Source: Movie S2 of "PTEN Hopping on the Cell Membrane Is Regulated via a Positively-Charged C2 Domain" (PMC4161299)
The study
PTEN is a PI(3,4,5)P3 phosphatase that shuttles between cytoplasm and membrane. The authors replaced basic amino acids in the cα2 helix of its C2 domain, making a series of mutants (PTEN1 to PTEN7) with progressively less positive charge, and tracked single molecules in living Dictyostelium discoideum cells.

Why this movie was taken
It shows examples of how individual molecules of one mutant, PTEN4, behave. PTEN4 is fused to HaloTag and sparsely labelled with the dye TMR; a molecule appears as a bright spot when bound to the basal membrane. Imaging is by total internal reflection fluorescence microscopy (TIRFM), which lights only a thin layer at the coverslip. Two panels, narrow left and wide right, separated by a white line, show separate example molecules. Yellow lines are tracked trajectories; a red label marks the molecule followed on the right. Scale bar 1 µm. Recording interval about 33 ms; playback 5 frames per second, slower than real time. No clock is printed.

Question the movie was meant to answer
How does the position and appearance of a single PTEN4 molecule change from frame to frame, and do the two examples move alike?

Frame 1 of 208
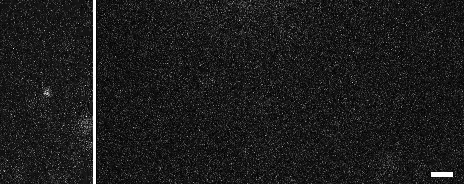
PTEN works where the cytosol meets the inner face of the plasma membrane. There it removes the 3-phosphate from PI(3,4,5)P3, opposing PI3-kinase, and in migrating *Dictyostelium* this helps confine PIP3 to the leading edge. PTEN has no transmembrane anchor. From other work, it docks reversibly through its N-terminal lipid-binding motif, phosphatase domain and C2 domain, with basic residues attracted to anionic lipids, and stays for a fraction of a second to seconds before returning to the cytosol. PTEN4 has lost part of the positive charge on the C2 domain's cα2 helix, so the movie probes how a weakened electrostatic contact changes the way one molecule holds on to the membrane, slides along it and lets go.

At the start, one PTEN4 molecule is probably already bound in the left example: its TMR forms a compact spot, as expected if it stays nearly in place during a 33 ms exposure. A fainter, broader patch near that panel's edge could be a fast-moving or out-of-focus molecule, or cell background. The right example shows no convincing bound molecule, only noise. Cytosolic PTEN4 diffuses too fast to form a spot, and most copies are unlabelled, so this membrane is not necessarily free of PTEN. One frame cannot yet reveal mobility.

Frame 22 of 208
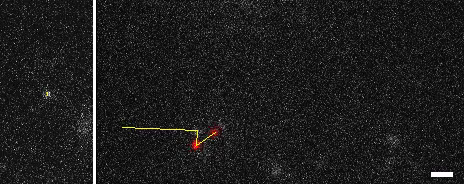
The two PTEN4 molecules hold the membrane very differently. The left one stays bound almost in place, its track spanning only 0.1-0.2 µm, little more than localization error; it is probably docked through several contacts or held by a slow-moving partner or lipid cluster. On the right, a molecule binds as a compact spot, is found about 3.4 µm away in the next 33 ms recording, and is then marked at two places in the one after, steps of about 0.7 and 1.1 µm. Both compact spots belong to a single exposure, so one molecule probably paused twice within it; two copies would look alike.

Even a lipid analogue in this organism's membrane diffuses at only 0.78 µm²/s (PMC7048775), about 0.3 µm in 33 ms, so continuous sliding cannot explain such steps. Brief detachment and rebinding, as fits a weakened cα2 contact, is the likelier account, although tracking may have joined two molecules. Other faint spots come and go, probably brief visits by other copies. The left panel's edge patch persists, making a fast-moving molecule unlikely there.

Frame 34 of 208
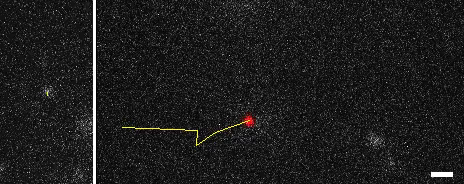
The right-hand PTEN4 molecule appears to switch from fast to slow movement while still on the membrane. It first travels another 1.6 µm or so in one 33 ms recording, then holds its place to within about 0.1 µm in the next, and its TMR stays in one compact spot. The background noise is new there, so this is a second exposure, not a repeated image. The molecule may have gained extra membrane contacts, for example by fuller docking of the phosphatase or C2 domain, or met a slow partner. A chance pause between two hops would look the same.

The 1.6 µm step again exceeds what a membrane-bound protein could slide in 33 ms, so a brief hop off the membrane or a mislinked track remains the choice for it; the stop itself is within reach of ordinary membrane diffusion.

The left molecule remains bound in place, its track no longer than before and its brightness unchanged. An untracked, blurred spot shifts by nearly 1 µm, possibly another mobile copy.

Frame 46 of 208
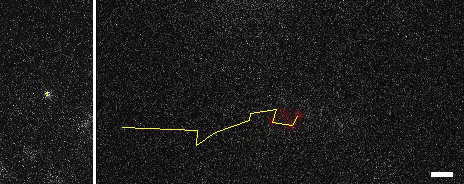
The right-hand PTEN4 molecule is moving again, so the stop I described was brief. My earlier suggestion of a switch to slow movement now looks short-lived at best. In two 33 ms recordings it is marked at five new places, with steps of about 0.3, 1.2, 0.6, 1.0 and 0.5 µm that turn back and forth, as expected for thermal motion and not directed transport. Several marked places within one exposure mean the steps are shorter than 33 ms, so speeds worked out at one step per recording are too low. That is far beyond sliding in this membrane and fits a loosely held protein that lets go and rebinds nearby.

Its TMR first splits into three small spots and then forms a dim haze over more than 1 µm. Each pattern belongs to a single exposure, so movement while the light was collected probably spread the signal; dimming alone does not show release.

The left PTEN4 molecule remains bound at one site, its signal steady. The untracked copy far to the right has faded, through release, bleaching or fast movement.

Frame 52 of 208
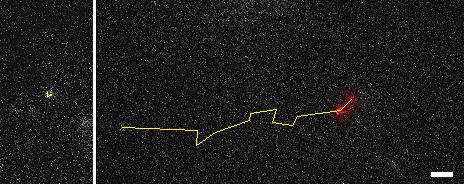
The right-hand PTEN4 molecule is still returning to the membrane and still travelling fast. Its TMR has brightened again after the dim haze, so that haze was not lasting release. It moves about 1.9 µm and then turns for another 0.8 µm. Signal is strongest at the end of the long step and extends toward the newest position within one exposure, as expected if it paused there and then moved on.

Net displacement is now about 10 µm in roughly 0.23 s, potentially most of the width of a *Dictyostelium* cell. If this is one molecule, its weakened cα2 contact lets a single visit, probably a chain of short contacts, carry phosphatase activity across much of the basal membrane. I called the movement undirected, but so much net displacement in one direction is unusual for a random walk; chance, choice of a striking example or mislinked tracks could explain it.

The left PTEN4 molecule stays within about 0.2 µm. Its spot has shifted slightly and looks roughly a third dimmer, partly because the drawn track now covers more of it, but it remains clearly visible.

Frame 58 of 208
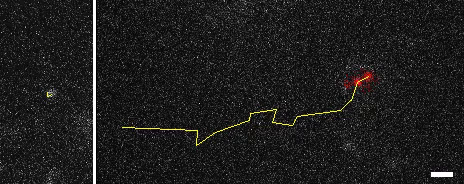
The right-hand PTEN4 molecule keeps wandering, now in shorter steps of about 0.8 and 0.6 µm. Its TMR is concentrated at the last two tracked positions, with a weaker patch beside them, all within one exposure. One molecule that touched down at several neighbouring places in 33 ms would give this pattern. Their combined light is greater than that of the compact spot seen during its earlier stop, however, so a second labelled copy nearby cannot be excluded. Even these shorter steps exceed what sliding could cover in a fraction of 33 ms, so brief release and rebinding still fits better than continuous contact. Counting recordings, the visit has lasted about 0.3 s so far.

The left PTEN4 molecule is a brighter spot again at the same site, so its slight dimming was blinking, noise or cover by the drawn track, not release. A faint, untracked spot about 3 µm from the mobile molecule may be another copy visiting briefly.

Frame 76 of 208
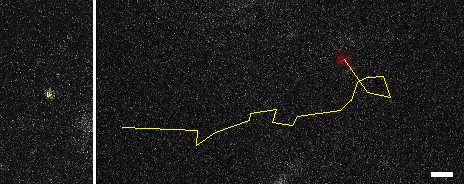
The right-hand PTEN4 molecule is still in contact with the membrane but has turned back on itself. It adds steps of about 0.7, 1.0, 1.1 and 1.8 µm, loops and crosses its own path, so roughly 4.6 µm of travel leaves it only about 1.4 µm from where the interval began. This reversal weakens any idea of directed transport and fits thermal wandering of a loosely held protein; the earlier net drift was probably chance or selection of a striking example.

Its TMR first spreads dimly over more than 1 µm in each of two exposures, then gathers into one more compact spot after the longest step. The molecule probably ranged widely, on and off the membrane, during those exposures and then moved less, perhaps through a briefly firmer membrane contact, though a chance short excursion would look the same.

Four new positions come from three recordings, so the number of marked places per 33 ms varies; counted in recordings, the visit has lasted about 0.4 s. The left molecule stays docked at its site.

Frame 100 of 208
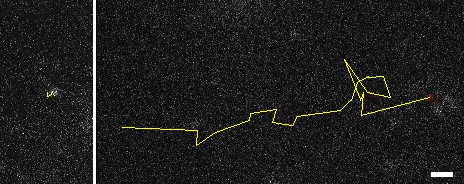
The right-hand PTEN4 molecule slows briefly, then makes one of the longest moves of its visit. After recrossing its own path by about 1.9 µm, its TMR gathers into a bright, compact spot and the next step is only 0.3 µm. That fits a momentarily firmer grip on lipids, though a chance short excursion would look the same. It then moves about 1.0 µm and 3.2 µm. If made in 33 ms, the last step again strains membrane sliding. PTEN4 may have hopped off and rebound, or the tracker may have joined another copy: the labelled signal is now faint, beside an untracked patch not evident there just before.

The left PTEN4 molecule is still bound, but its spot has crept about 0.25 µm, taking its track to roughly 0.4 µm. My "docked at its site" was too strict; slow diffusion, perhaps with a partner or lipid cluster, fits better. Other spots appear and fade, probably short visits by other copies.

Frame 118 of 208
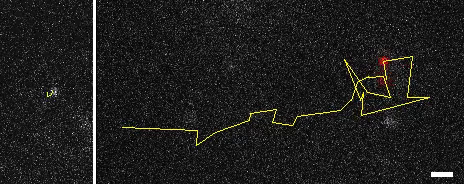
The right-hand PTEN4 molecule remains at the membrane, turning back toward the region it explored earlier. Steps of about 1.0, 1.8, 1.3 and 0.8 µm leave it only about 2.1 µm from the interval's start, again like an undirected walk. Its TMR appears first at two places 1 µm apart within one exposure, the first of them its last known position. It then spreads into a haze roughly 1 µm wide, and finally brightens at one compact position with weaker signal at the next, as expected when a brief stop is followed by renewed movement.

These are three recordings, bringing the visit to about 0.6 s. Displacements of 1.0-1.9 µm per recording imply over 10 µm²/s, more than ten times faster than lipids move in this membrane (PMC7048775). A continuously bound protein could not keep this up, so repeated brief hops between lipid contacts are the simplest explanation, with mislinked copies still possible.

The left molecule stays near its site without further clear creep. Nearby untracked spots come and go, probably other copies visiting briefly.

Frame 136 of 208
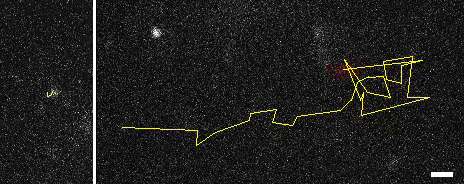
The newly arrived PTEN4 molecule, an untracked copy on the same stretch of membrane, shows that fast roaming is not the only way this mutant binds. Its TMR appears faintly, then becomes a bright, compact spot and keeps its place through the rest of the interval, probably in a firmer docked state like the left example. Staying put concentrates its light, so it outshines the tracked molecule, though two dyes close together would also look bright.

The tracked PTEN4 takes steps of about 0.8, 0.9 and 1.0 µm, then one of 3.6 µm back across its path, with its TMR spread into haze throughout. That is the third jump above 3 µm, and 33 ms is short for it even for a cytosolic protein of this size. Yet the place it left is empty afterwards and the place it reached was empty before, as was true of the other two jumps. One molecule hopping would leave this pattern; a mislink would need one copy to vanish and another to arrive in the same recording. In model bilayers, isolated C2 domains make such long jumps by brief excursions into solution (PMC4671060).

The left molecule stays at its site, dimming only within its earlier flicker.

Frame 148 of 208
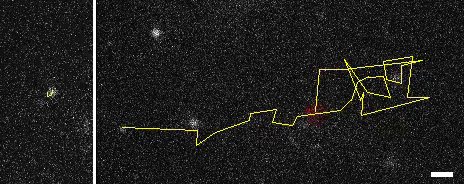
The tracked PTEN4 molecule slows briefly, then is followed back onto membrane it crossed early in its visit. After a step of about 1.1 µm its TMR gathers from haze into a compact spot. It then moves about 2.0 µm and spreads into a haze roughly 1 µm wide, which fits another short, weak pause between lipid contacts. If each step took 33 ms, the two imply about 20 µm²/s, close to cytosolic rates, so uninterrupted membrane sliding is hard to defend. Brief hops could explain it, but a mislink is also possible, because a diffuse untracked patch lay beside the molecule just before the long step and is then gone.

The stationary copy stays put, so its firm docking outlasts several recordings. Another copy appears as a compact spot beside the early track, probably newly bound from the cytosol. The left molecule is clear again at its site, so its latest dimming was not release.

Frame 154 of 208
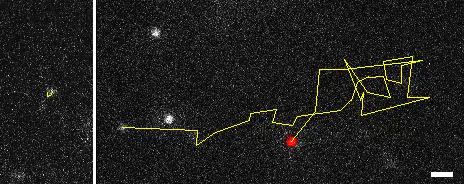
The tracked PTEN4 molecule makes one clear move of about 1.6 µm off its old path, then holds to one small area of membrane. Its TMR, a dim haze before the move, is now one of the brightest, most compact spots of its visit, so it probably moved little during this exposure. A briefly firmer grip on lipids would do this, as would a chance short excursion. The strong signal shows that the earlier haze was neither bleaching nor lasting release.

The copy beside the early track has gone from its old place, and a similar compact spot now lies about 1.1 µm away. If they are one molecule, it moved between two brief pauses, so I was wrong to treat a compact, bright spot as a sign of firm docking without repeated views at one site. The other stationary copy passes that test again. The left molecule stays at its site, dim within its usual flicker.

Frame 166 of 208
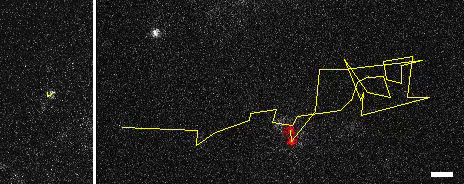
The tracked PTEN4 molecule keeps its grip a little longer, then starts to move again slowly. Its TMR stays bright and compact at the same place against new background noise, which makes a firmer membrane contact more likely than the chance short excursion I also allowed, though two or three recordings cannot settle it. It then shifts only about 0.5 µm, its light divided within one exposure between the old and the new position, each dimmer than the single spot before. One molecule that spent part of the 33 ms at each place would look like this. A step of that size is long but not impossible for sliding along lipids; a short hop, leaving little light in between, fits the two separate spots at least as well. A faint unmarked haze just beyond the new position could be its own smeared light or another copy.

The bright copy beside the early track vanishes within one recording. Release, bleaching or fast movement would look alike, but its strong signal just before shows again that brightness does not predict a long stay. The stationary copy and the left molecule hold their sites.

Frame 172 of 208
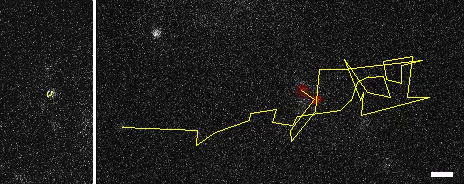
The tracked PTEN4 molecule's slow spell ends, and it roams again. After the 0.5 µm shift it moves about 1.8 µm back toward membrane it crossed earlier, then turns for another 0.8 µm. Its TMR falls from bright and compact to two separate spots at the latest positions, both within one exposure and each less than half as bright as the spot during its stop. One molecule that touched down at both places in the same 33 ms would divide its light this way, so the pattern favours a hop over smooth sliding, which would leave a streak; two copies would look similar. Any firmer contact was therefore brief, about 0.1 s over three recordings, as expected if few charges hold the cα2 helix to anionic lipids. The 1.8 µm move, over 20 µm²/s, again points to a hop or mislink.

The haze I thought might be the molecule's own smeared light lay off its onward path and is gone, so another copy is somewhat more likely.

The stationary copy holds firm, and the left molecule's track only curls within its site, showing that both binding modes coexist.

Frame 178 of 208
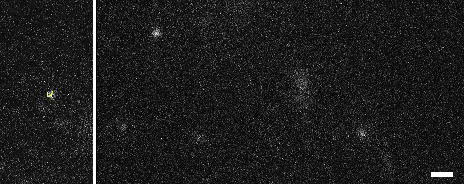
The tracked PTEN4 molecule's recorded visit ends in this interval, but release from the membrane is not proven. Its label and path disappear, yet a dim TMR haze about 1.5 µm long lies within about 0.4 µm of its last marked position. This light belongs to a new exposure, so it is not left over from the earlier one. It could be the same molecule still roaming, too smeared to localize, or another copy. Return to the cytosol, bleaching or a jump beyond the tracker's reach would all end a track this way. The visit spans 28 recordings, about 0.9 s, if it was one molecule throughout.

Exchange continues around it: a compact spot about 3.3 µm away replaces a faint nearby patch, probably a mobile copy that slowed, and weaker spots appear elsewhere. The stationary copy and the left molecule remain at their sites.

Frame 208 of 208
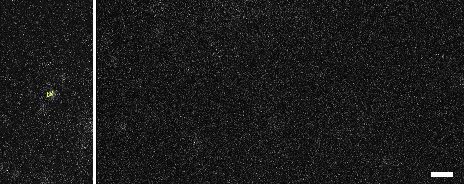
The right-hand membrane loses its last clearly detectable PTEN4 molecules, while the left molecule is still held. The haze at the end of the tracked path first gathers into a compact spot, so a mobile copy was still bound after tracking stopped and slowed briefly, then faded and disappeared. If it was the tracked molecule, tracking ended before its visit did.

A nearby faint copy brightens and pauses. It and the stationary copy then dim together and are both gone one recording later. The stationary copy's quick loss fits one molecule releasing or one dye bleaching. Their near-coincident disappearance may be chance; a focus change could also contribute. Unlabelled PTEN may remain.

The stationary copy stayed roughly 0.4 s from its arrival, against about 0.9 s for the tracked roamer, if that was one molecule. Slow movement therefore need not mean a longer visit. The left molecule stays near its site for the whole movie, about 1.2 s, with its final dimming within earlier flicker. Its slow wander, about 0.04 µm²/s, resembles the slowest state reported for membrane-bound PTEN in these cells (PMC3542079). The two examples clearly move differently, though two cannot show how common each mode is.

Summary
PTEN binds reversibly to the inner plasma membrane, where it removes the 3-phosphate from PIP3. Each visit's length and mobility set how much membrane one enzyme can serve. PTEN4 has fewer basic charges on its cα2 helix, which probably weakens its grip on anionic lipids.

The left molecule stayed near one site from frame 1 to the end, 36 recordings or about 1.2 s. It flickered and crept only about 0.4 µm, roughly 0.04 µm²/s, like the slowest state known for membrane-bound PTEN (PMC3542079). The right molecule was tracked from frame 10 until just before frame 178, 28 recordings or about 0.9 s. It travelled about 10 µm net by frame 52, then doubled back repeatedly, with short slow spells at frames 28-34, 82-88 and 154-166. Its TMR was usually compact when it slowed and hazy or split when it roamed.

Other copies came and went, including a nearly stationary one from about frame 124 that lasted roughly 0.4 s. By frame 208 no clear spot remained on the right. Release, bleaching and focus change cannot be separated there.

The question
The two examples do not move alike, and the movie shows this clearly. The left PTEN4 molecule remains a small, flickering spot at nearly one position (frames 1, 52, 118, 154, 208). The right molecule shifts about 0.3-3.6 µm between marked positions, apart from two near-stops, turning without consistent direction (frames 10-172). Its appearance changes with its motion: dim haze while roaming (frames 46, 112), two or three separate spots within a single exposure (frames 22, 40, 172), a bright, compact spot when it slows (frames 154-160). Each view is a separate exposure with its own noise, so the haze and pairs are not mixtures of successive images.

The movie answers only partly how one molecule moves between positions, because excursions off the membrane are not seen and other copies are near. Two chosen examples cannot show how common each behaviour is.

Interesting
1. The roaming molecule slowed briefly, most convincingly at frames 154-160. PTEN4 may switch between loose and firmer docking during one visit. Confidence is moderate to low, since random motion also gives short steps. Fit one- and two-state diffusion models to many tracks, then mutate other membrane-contact sites.

2. Between recordings the right track's displacements imply about 20 µm²/s, some thirty times faster than a lipid analogue in *Dictyostelium* membrane (0.78 µm²/s, PMC7048775), and three jumps exceeded 3 µm. Continuous sliding cannot do this, whereas hopping through the cytosol and rebinding can; C2 domains hop on model bilayers (PMC4671060). Each long jump left an empty site and reached a previously empty one, and split spots often share out the light. Confidence in hopping is moderate, because other copies arrive and leave nearby and some links may be wrong. Use sparser labelling, faster recording and two dye colours; mislinks should fall as labelling thins, whereas true hops should persist.

3. Slow movement did not guarantee a long stay: the stationary copy lasted about 0.4 s, the roamer about 0.9 s. Mobility and release may depend on different contacts. Confidence is low, given three molecules, bleaching and possible mislinks. Compare dwell time with diffusion across PTEN1-PTEN7, correcting for bleaching by varying laser power.

